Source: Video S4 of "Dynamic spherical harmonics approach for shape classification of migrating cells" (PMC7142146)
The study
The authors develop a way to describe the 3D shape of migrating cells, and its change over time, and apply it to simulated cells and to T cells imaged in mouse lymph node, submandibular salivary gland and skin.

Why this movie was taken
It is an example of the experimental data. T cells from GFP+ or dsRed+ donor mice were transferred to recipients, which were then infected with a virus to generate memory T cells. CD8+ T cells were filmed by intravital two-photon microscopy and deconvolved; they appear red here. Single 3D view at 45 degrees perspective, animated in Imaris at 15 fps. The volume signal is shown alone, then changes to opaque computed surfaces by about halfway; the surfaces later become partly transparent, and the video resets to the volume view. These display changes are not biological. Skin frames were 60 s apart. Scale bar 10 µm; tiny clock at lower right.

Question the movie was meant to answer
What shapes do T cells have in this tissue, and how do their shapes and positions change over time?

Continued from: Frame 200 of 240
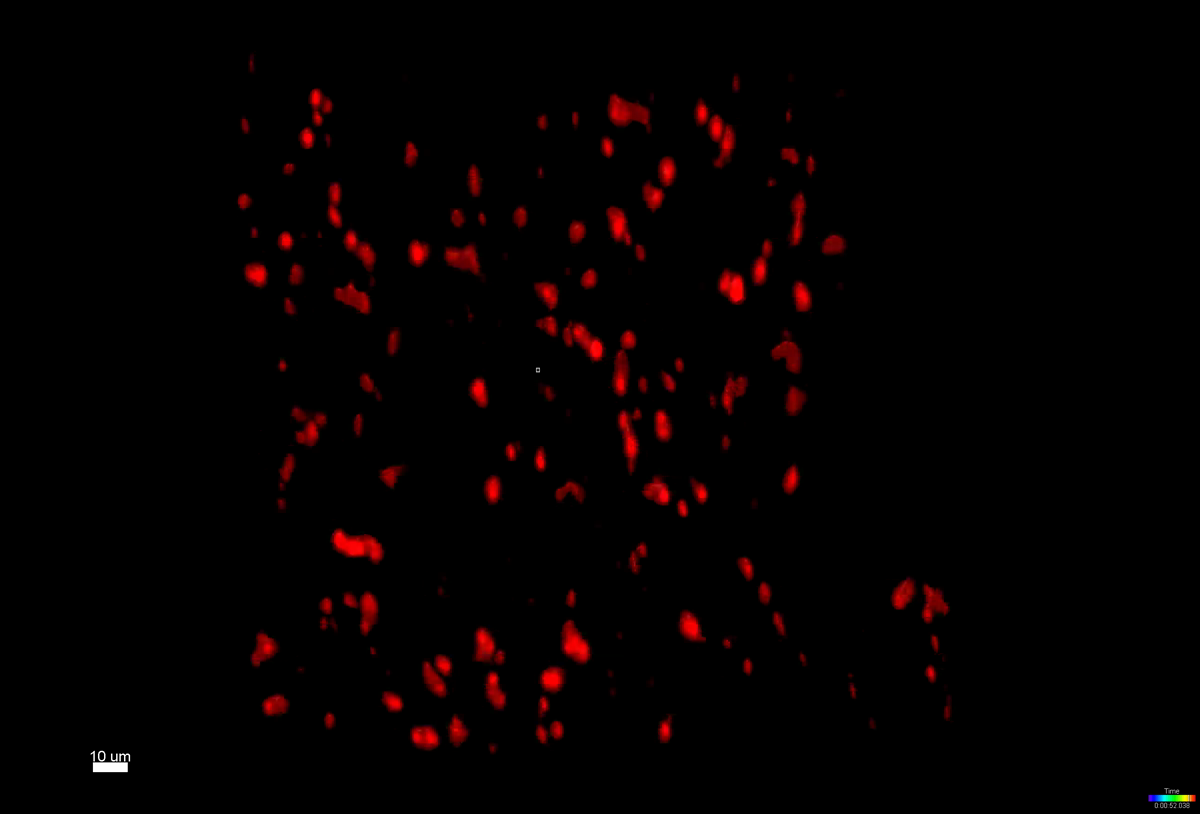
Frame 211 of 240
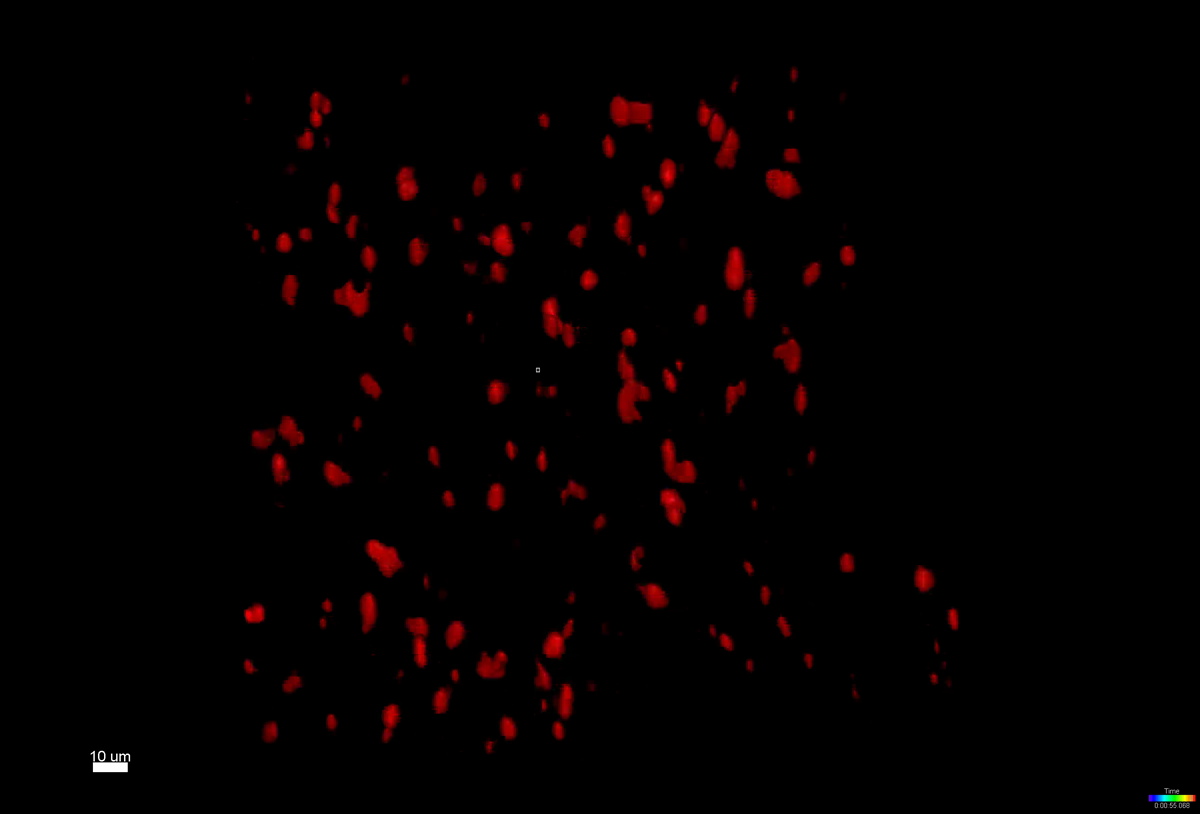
The migrating T cells stretch and then gather at one end, and a tail seen earlier proves a reliable guide to direction. The lower-right cell moves about 13 µm away from the side where its thin tail lay, over 4 µm per recorded step, or about 13 µm/min at an assumed 20 s. This supports a myosin-retracted uropod over a neighbour. At lower left, the bent rod straightens to about 16 µm, then shortens into a lobed body shifted some 8 µm. It acts as one cell extending and compacting, which weakens the touching-cells alternative, though its lobes leave some doubt.

Near the edge pair, the lobed cell draws out, then becomes a compact oval about 7 µm farther outward, so its spreading was probably a pause to probe. The pair holds position, as do the arch and the filling hooked cell.

Right of centre, the two bodies that had separated merge again into a C, favouring renewed contact or overlap. The general dimming and smoothing fit the display switch.

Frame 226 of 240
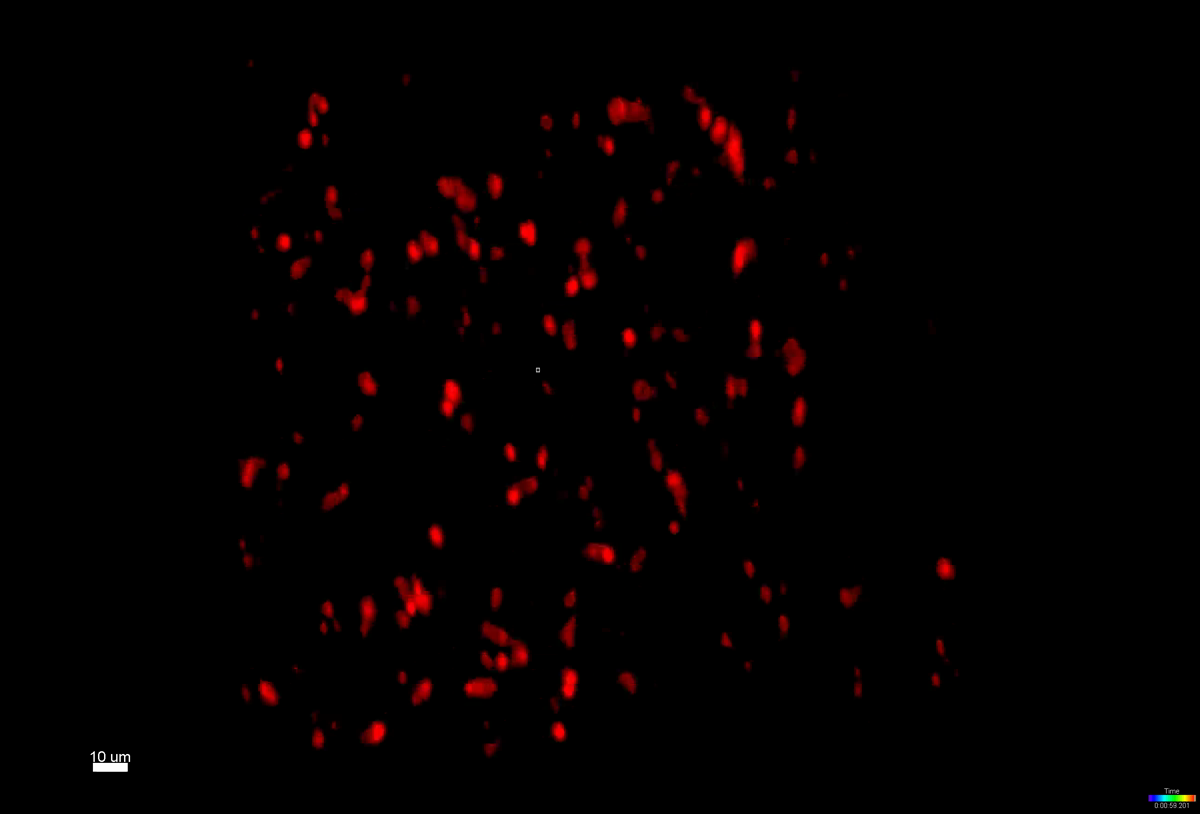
The migrating T cells thread past and collide with anchored neighbours without carrying them along, so motility still looks set cell by cell. Below the centre, a bright oval stretches into a rod beside a small curved cell that stays put, then gathers about 18 µm away, between 4 and 5 µm per recorded step, or 13–15 µm/min at an assumed 20 s. This fits a held actin-driven front with the rear drawn in by myosin. Left of centre, another cell elongates along its path, becomes two-lobed and rounds up about 13 µm on.

Above the centre, a two-lobed body proves to be two cells: one leaves for a neighbour about 12 µm away while the other stays. Near the upper right, a cell bends, spreads to three corners, then lengthens against a chain of cells.

The lower-left body stretches, then breaks into lobes among neighbours, so my one-cell reading is less secure. The C right of centre also separates, supporting transient contact. The hooked cell curls and refills in place, and the edge pair holds. The late brightening fits the display reset.

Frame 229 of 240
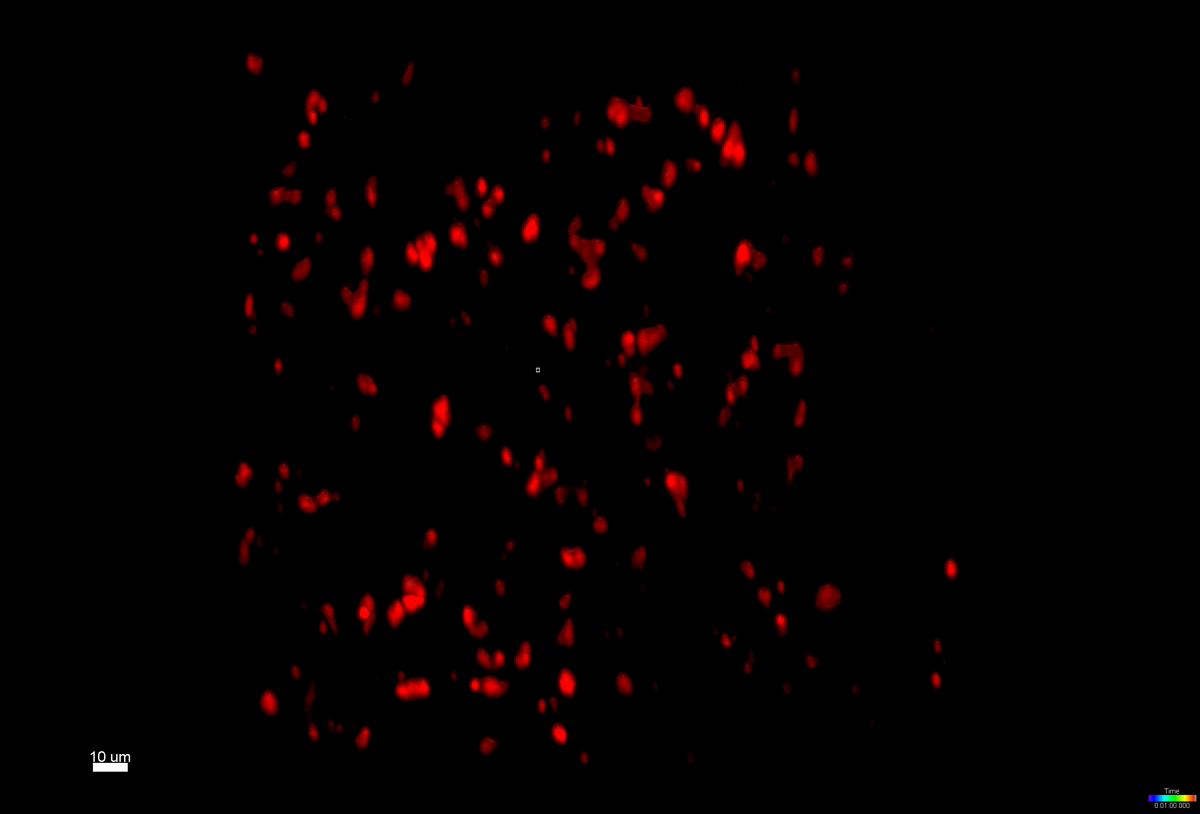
Many T cells shift or reshape in what is one recorded step: they hold unchanged at first, then change together as the clock passes from about 59 to 60. Synchronous change here reflects sampling, not a shared signal. Below the centre, the two-lobed cell probably compacts about 8 µm to the left, and a dim three-cornered cell at lower right rounds up while moving about 6 µm toward its neighbours. Both fit protrusion withdrawal and myosin-driven retraction of the rear. These shifts exceed the usual 3–5 µm per step, perhaps brief bursts near 20 µm/min if the step is 20 s, although mistaken identity across the gap is possible.

The filled hooked cell reopens into a hook in place, again probably around a fixed obstacle. Above the centre, the linked bodies become a branched shape, through spreading or overlap. Several bodies brighten or appear at the margins, consistent with entry in depth or the display reset. The edge pair and tapered cell right of centre hold position, so the whole tissue did not drift.

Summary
CD8+ T cells here behave as a mixed population: some migrate, some reshape in place, and about 40 sites stay occupied almost throughout, accounting for roughly a third of the labelled bodies in any volume. The clock runs from 0 to 60 by frame 229 and advances once per recorded volume, so it counts steps. The crowd of compact cells points to a lymph node rather than skin; comparable lymph-node imaging records every 20 s (PMC6743022), which would make this about 20 minutes.

Migrants typically stretch, then gather farther along, often after rounding up or turning. This fits actin-driven extension followed by myosin-driven retraction, although neither protein was labelled. Selected cells averaged 2–5 µm per step, or about 6–16 µm/min at 20 s. One cell drew out, then compacted ahead of a thin tail (frame 200, step 52), and next moved away from it (by frame 211, step 55).

Bright groups formed and broke up repeatedly, showing brief contacts or overlap in depth, and mobile cells repeatedly passed over sessile ones. Some cells appeared or faded, probably crossing the volume boundary. The edge pair held its site throughout, so neighbouring migration was not whole-tissue drift. Whole-field smoothing and dimming came and went with the display.

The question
The movie answers it partly. T cells appear as ovals, rods, spindles, and two-lobed, hooked or branched forms. Frame 1 is mostly compact ovals; frame 139 shows a hook and elongated cells; frames 189 and 229 show rods and lobed bodies. Frames 81, 200 and 211 best link stretching and compaction to travel. Frames 117 and 139 show that cells can also change shape without moving, so shape alone does not predict motility. The single projected view, overlap and gaps between recorded volumes leave some shapes and identities uncertain. The speeds per minute depend on assumed timing, and no visible structure confirms the tissue.

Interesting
1. Many bodies stay put for the whole movie, some in short rows (upper right and near the edge pair; frames 1, 139, 229). They could be T cells arrested on antigen-presenting cells or held by adhesion along a fibre or vessel, or autofluorescent host cells. Their persistence is fairly certain; their identity is not. Spectral controls, a T cell marker and dendritic cell, matrix or vessel labels would test this.

2. Two sessile bodies keep remodelling on their sites. One on the right changes from an oval to a hook that repeatedly fills and reopens (frames 1, 139, 189, 229); a dim arch below the centre repeatedly loses and regains the bridge between its two feet (frames 33, 53, 65, 189). They may wrap around an obstacle or a host cell. The remodelling is moderately certain; the cause is a guess. Labelling macrophages, dendritic cells and collagen would help.

3. Processes were sometimes leading edges (frames 117–128, 179) and sometimes tails (200–211), and one apparent tail (frame 168) was a sessile neighbour being uncovered. Cells may probe before choosing a path. I am moderately confident. Faster imaging with an F-actin reporter and a uropod marker, plus myosin inhibition, would test it.

